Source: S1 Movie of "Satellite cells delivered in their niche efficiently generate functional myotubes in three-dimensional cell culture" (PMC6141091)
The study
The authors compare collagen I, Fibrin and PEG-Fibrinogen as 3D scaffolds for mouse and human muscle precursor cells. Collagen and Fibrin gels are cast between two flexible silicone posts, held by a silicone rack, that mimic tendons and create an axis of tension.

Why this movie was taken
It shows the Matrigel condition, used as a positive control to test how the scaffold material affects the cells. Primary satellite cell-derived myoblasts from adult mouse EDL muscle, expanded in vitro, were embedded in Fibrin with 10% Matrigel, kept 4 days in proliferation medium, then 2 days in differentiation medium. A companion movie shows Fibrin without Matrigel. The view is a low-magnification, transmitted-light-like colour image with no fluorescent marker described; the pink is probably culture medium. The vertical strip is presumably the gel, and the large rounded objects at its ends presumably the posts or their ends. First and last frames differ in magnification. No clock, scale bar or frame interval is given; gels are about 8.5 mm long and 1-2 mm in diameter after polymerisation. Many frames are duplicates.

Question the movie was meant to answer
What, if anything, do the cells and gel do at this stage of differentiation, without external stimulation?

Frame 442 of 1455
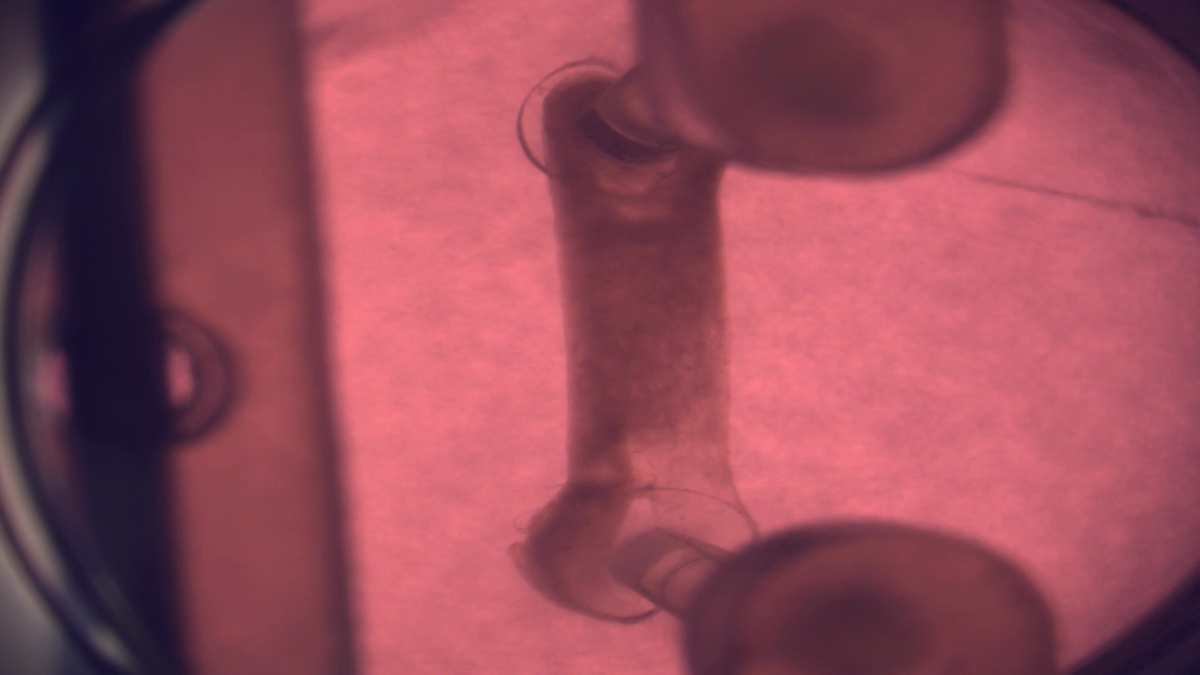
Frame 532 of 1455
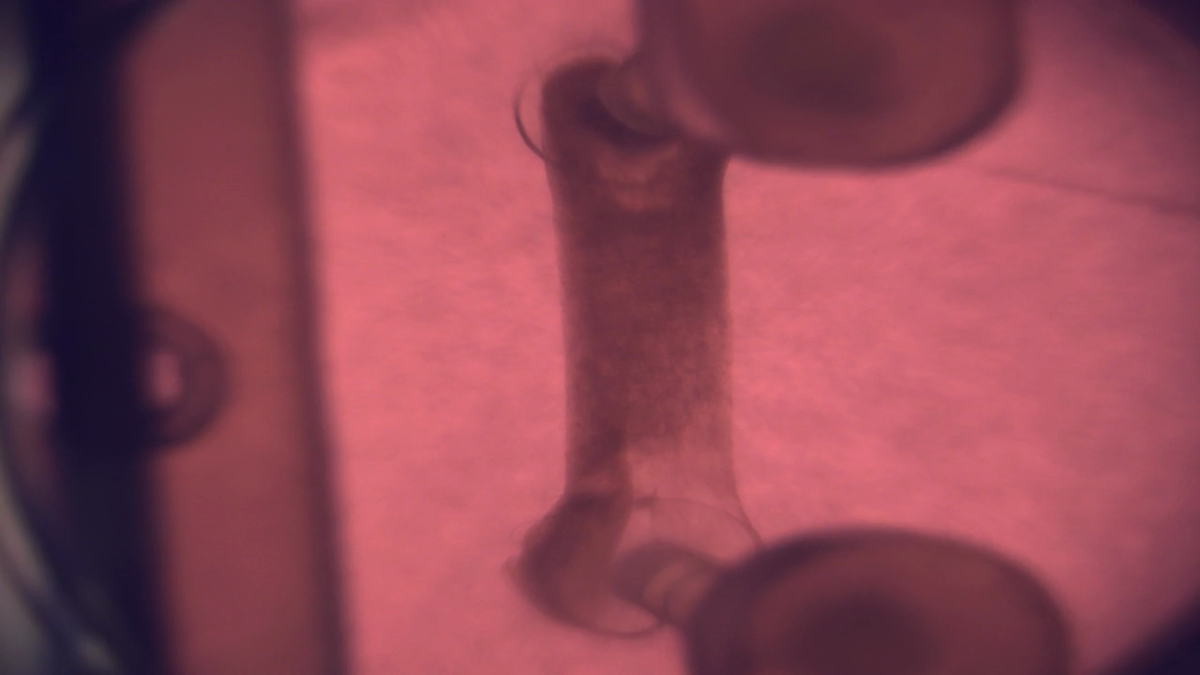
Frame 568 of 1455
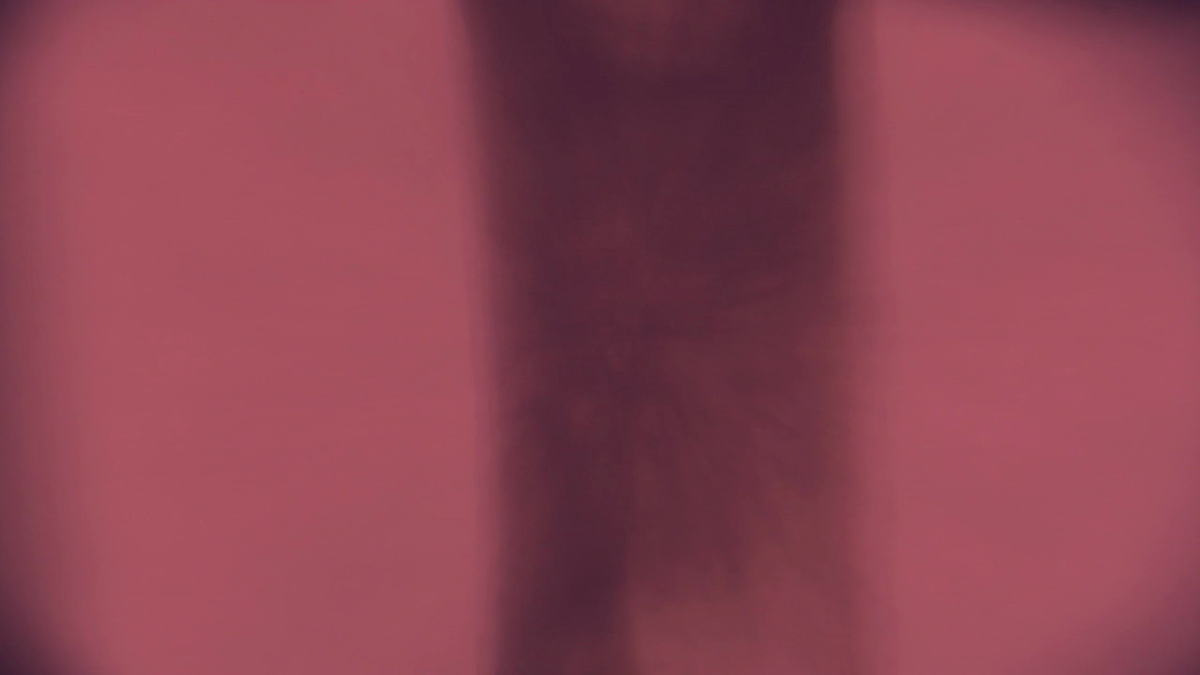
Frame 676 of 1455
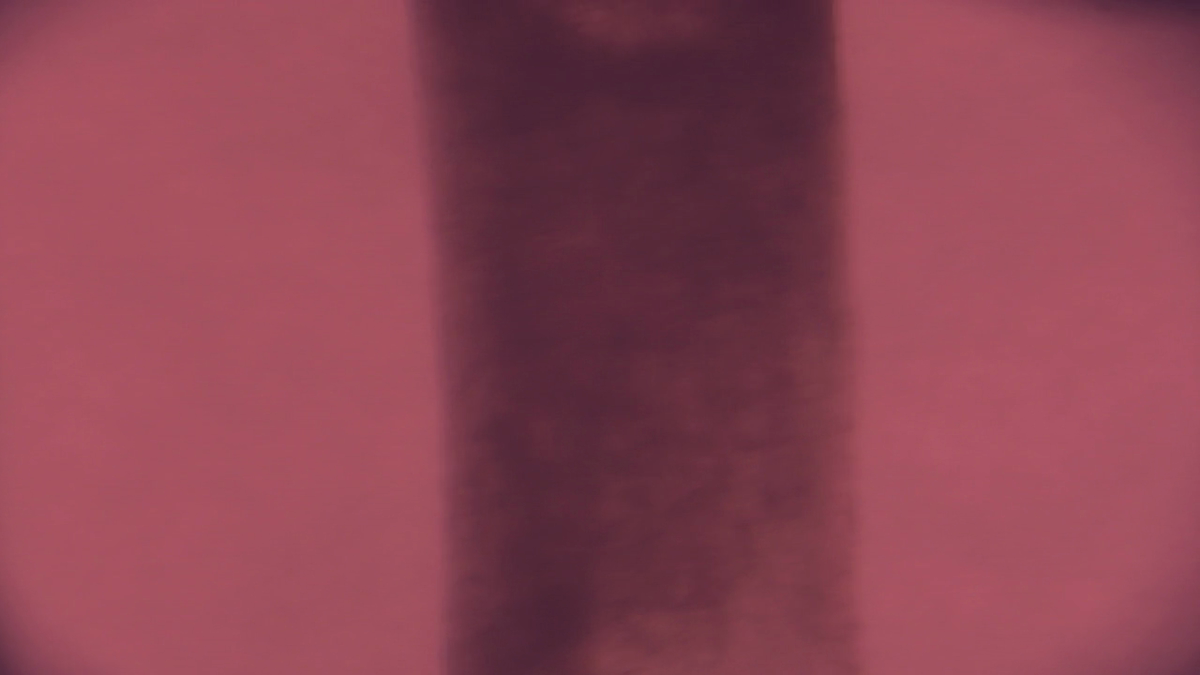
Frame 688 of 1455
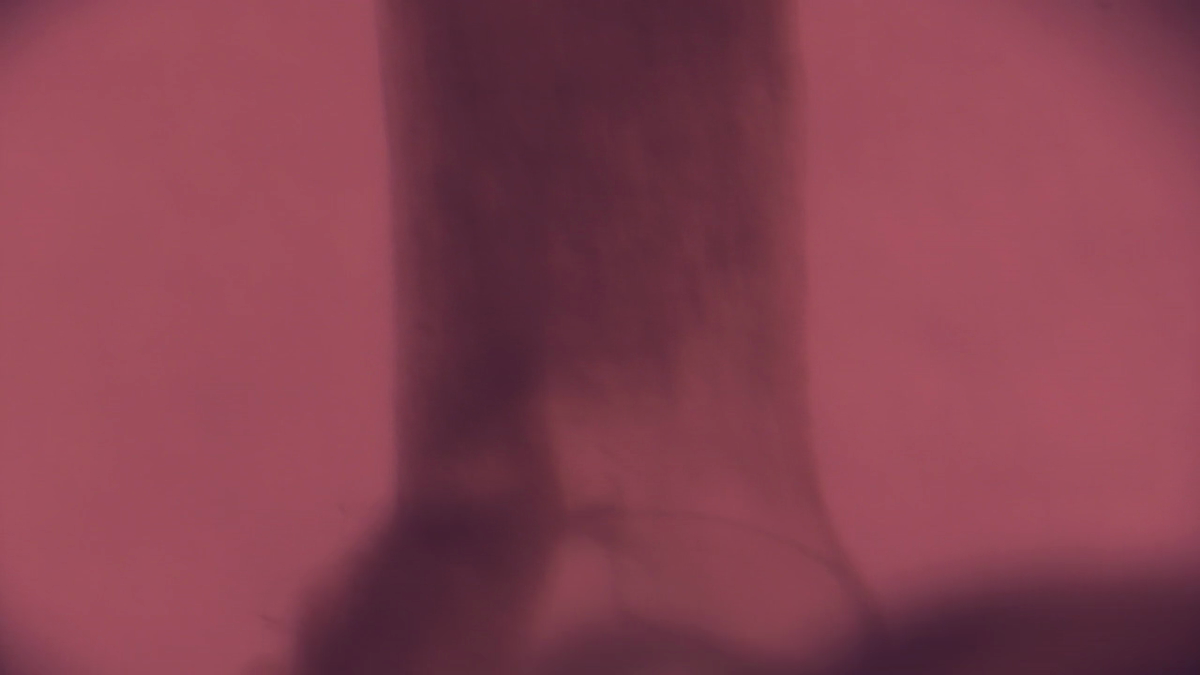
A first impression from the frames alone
Contractile activity comes in long bouts separated by a near-silence. The frames show repeated contractions until about frame 466, rest broken by only a few isolated twitches until about frame 742, then repeated contractions to the end. The background does not predict switching. Independently firing myotubes would normally be expected to average out rather than stop and restart as one tissue. Inference: a shared state, such as medium ions, temperature, membrane potential, mechanical feedback or weak coupling, may gate many myotubes together. Zoom and stage moves fall within the silence, and elapsed time is unknown.

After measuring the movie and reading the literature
Lab-grown muscle pauses its twitching, then restarts
In one movie of one gel, a mouse muscle strip grown between two posts twitches almost without a break, relaxes and stays nearly still through one pause with about four isolated twitches, then starts again; why it stops and restarts is untested.

What cannot be tested comes first. There is one pause, in one gel, with no replicate, clock, calcium signal or drug. The cause of the pause is open.

The pause itself is real. The gel is a strip of mouse myotubes between two soft posts, without nerve or stimulation. Tracking tiles on every third frame, the strip deforms by about 0.7-1.0% of its width per step before frame 467 and after 745, but at 472-529 only 0.09%, equal to the background. In the pause 82% of 66 steps are quiet, against 4.7% of 148 before and 0.9% of 214 after. Fourteen consecutive quiet steps occur at 472-511 in an undisturbed stretch. The same tracker finds the twitch at 514, and brightness keeps changing, so the clip is not frozen.

The stop comes at unchanged zoom with the dish still, about 60 frames before the microscope zoom changes. The rest of the pause is less clean. Stage moves and zooms fill much of it, and all four or so isolated twitches fall close to a brightness jump or a move. A background shift at 727-730 precedes the restart at 745 by some 15 frames. Handling may have prolonged the pause, evoked twitches or triggered the restart, although similar moves and zooms elsewhere stopped nothing.

Silence also reveals a rest length. In bout 1 the strip is on average 1.7% shorter than in silence and never fully relaxes. Twitches summing into tone is an inference.

In 5 of 5 mapped large shortenings, including 514, every inner segment shortens. A local contracting zone would stretch its neighbours, so contraction is distributed (with inference). Against a single shared clock, the two ends are poorly correlated in dense activity of bout 1 (down to -0.14) and bout 2 (down to -0.17). A shared on/off state, band-long bundles, and medium or temperature drift all remain possible. Constant-rate independent firing does not fit the pause.

The Fibrin-only control shows no twitch in 4 of 4 windows. None of the 4 other movies showed the pause, but S3 and S5 lack a calibrated noise floor and S4 was judged by eye.

The paper reports only robust spontaneous contraction here; Fig 4 and S2 Fig carry no contraction data. Population-wide bursts attributed to electrical coupling (PMC5095645) and unexplained quiet days (PMC6190753) are known in flat cultures. Ten searches found no stop-and-restart description in a 3D gel. I rate it a new case of a known kind.

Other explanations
1. Handling. Onset: 10%. The band stops at 469-472 at unchanged zoom with a still background, about 60 frames before the zoom at 532; but brightness jumped at 439-442 and rose slightly at 466-472. Prolonging the pause or triggering its twitches and the restart: 25%. Zooms and moves fill much of the pause (532-571, 598, 610-622, 676-706), and a background shift at 727-730 comes only about 15 frames before the restart at 745. Against: activity continued through moves at 80-170 and zooms at 238-253, 937-958, 994 and 1132.
2. Illumination: 5-10%. 58 brightness steps above 1.5 units in the movie, many from zooming; within bouts activity does not track brightness (Spearman 0.09, 0.08, -0.11, all p>0.27). Steps at 325, 346, 391, 1048, 1252 and 1384 stopped nothing. A light-evoked twitch at 514 (jump at 511) is not excluded.
3. Splice or frozen frames: 5% for the onset: no field shift at 466-472, changing brightness, small residual elongation and a twitch. Cuts inside the zoom at 532-571 cannot be excluded, so the pause length is uncertain.
4. Slow environmental change outside the incubator (temperature, pH): 20%, untested; explains stopping better than recovery. It would be one form of a shared state.
5. One or two long bundles spanning the strip stop while the rest never contracted: 20%. Distributed strain excludes a short local bundle, not band-long ones.
6. Fatigue: 5%. 442-466 includes some of the largest shortenings.

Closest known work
PMC5095645 (opened in passages), nearest: cultured rat myotubes on electrode arrays fire concomitant bursts across a 0.8 mm field from day 3-4, attributed to electrical coupling "in contrast to the expected electrical independence of mature myotubes". Same: population-wide bursting without nerve. Left as new: one 3D gel in which mechanical activity stops and restarts, with full relaxation in the pause.
PMC6190753 (opened in passages): primary myotube cultures synchronise with time across the chip (9 of 9 cultures), with "inexplicably quiet days". Same: shared activity and unexplained quiet. Differs: 2D, electrical, days.
PMC4337710 (opened in passages): human 3D myobundles twitch spontaneously and force rises with stimulation frequency; no pause analysis in passages read.
PMC8516940 (opened in passages): occasional spontaneous contractions bending posts; no temporal pattern in passages read.
PMC7411013 (opened in passages): spontaneous contractions "more concerted" on softer gels, not analysed.
PMC8175425, PMC7064368, PMC9371355, PMC5760720: openings only.

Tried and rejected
Raw frame differences: dominated by zoom, focus and brightness. Library phase correlation failed, replaced by cross-correlation tiles. Band-wide speed at high zoom is contaminated by stage motion, so deformation relative to the band was used. Comparing rest length of 472-511 with 1135-1453: rejected, zooms differ slightly. First cross-movie tracking gave no output, rerun lighter. Strain correlations that include the baseline offset overstate synchrony, so step-based values are quoted for bout 1; bout 2 was only measured the first way. My earlier statement that the restart came 40 frames after the last move was wrong: a background shift at 727-730 is closer. Rates in seconds not attempted: no frame interval.

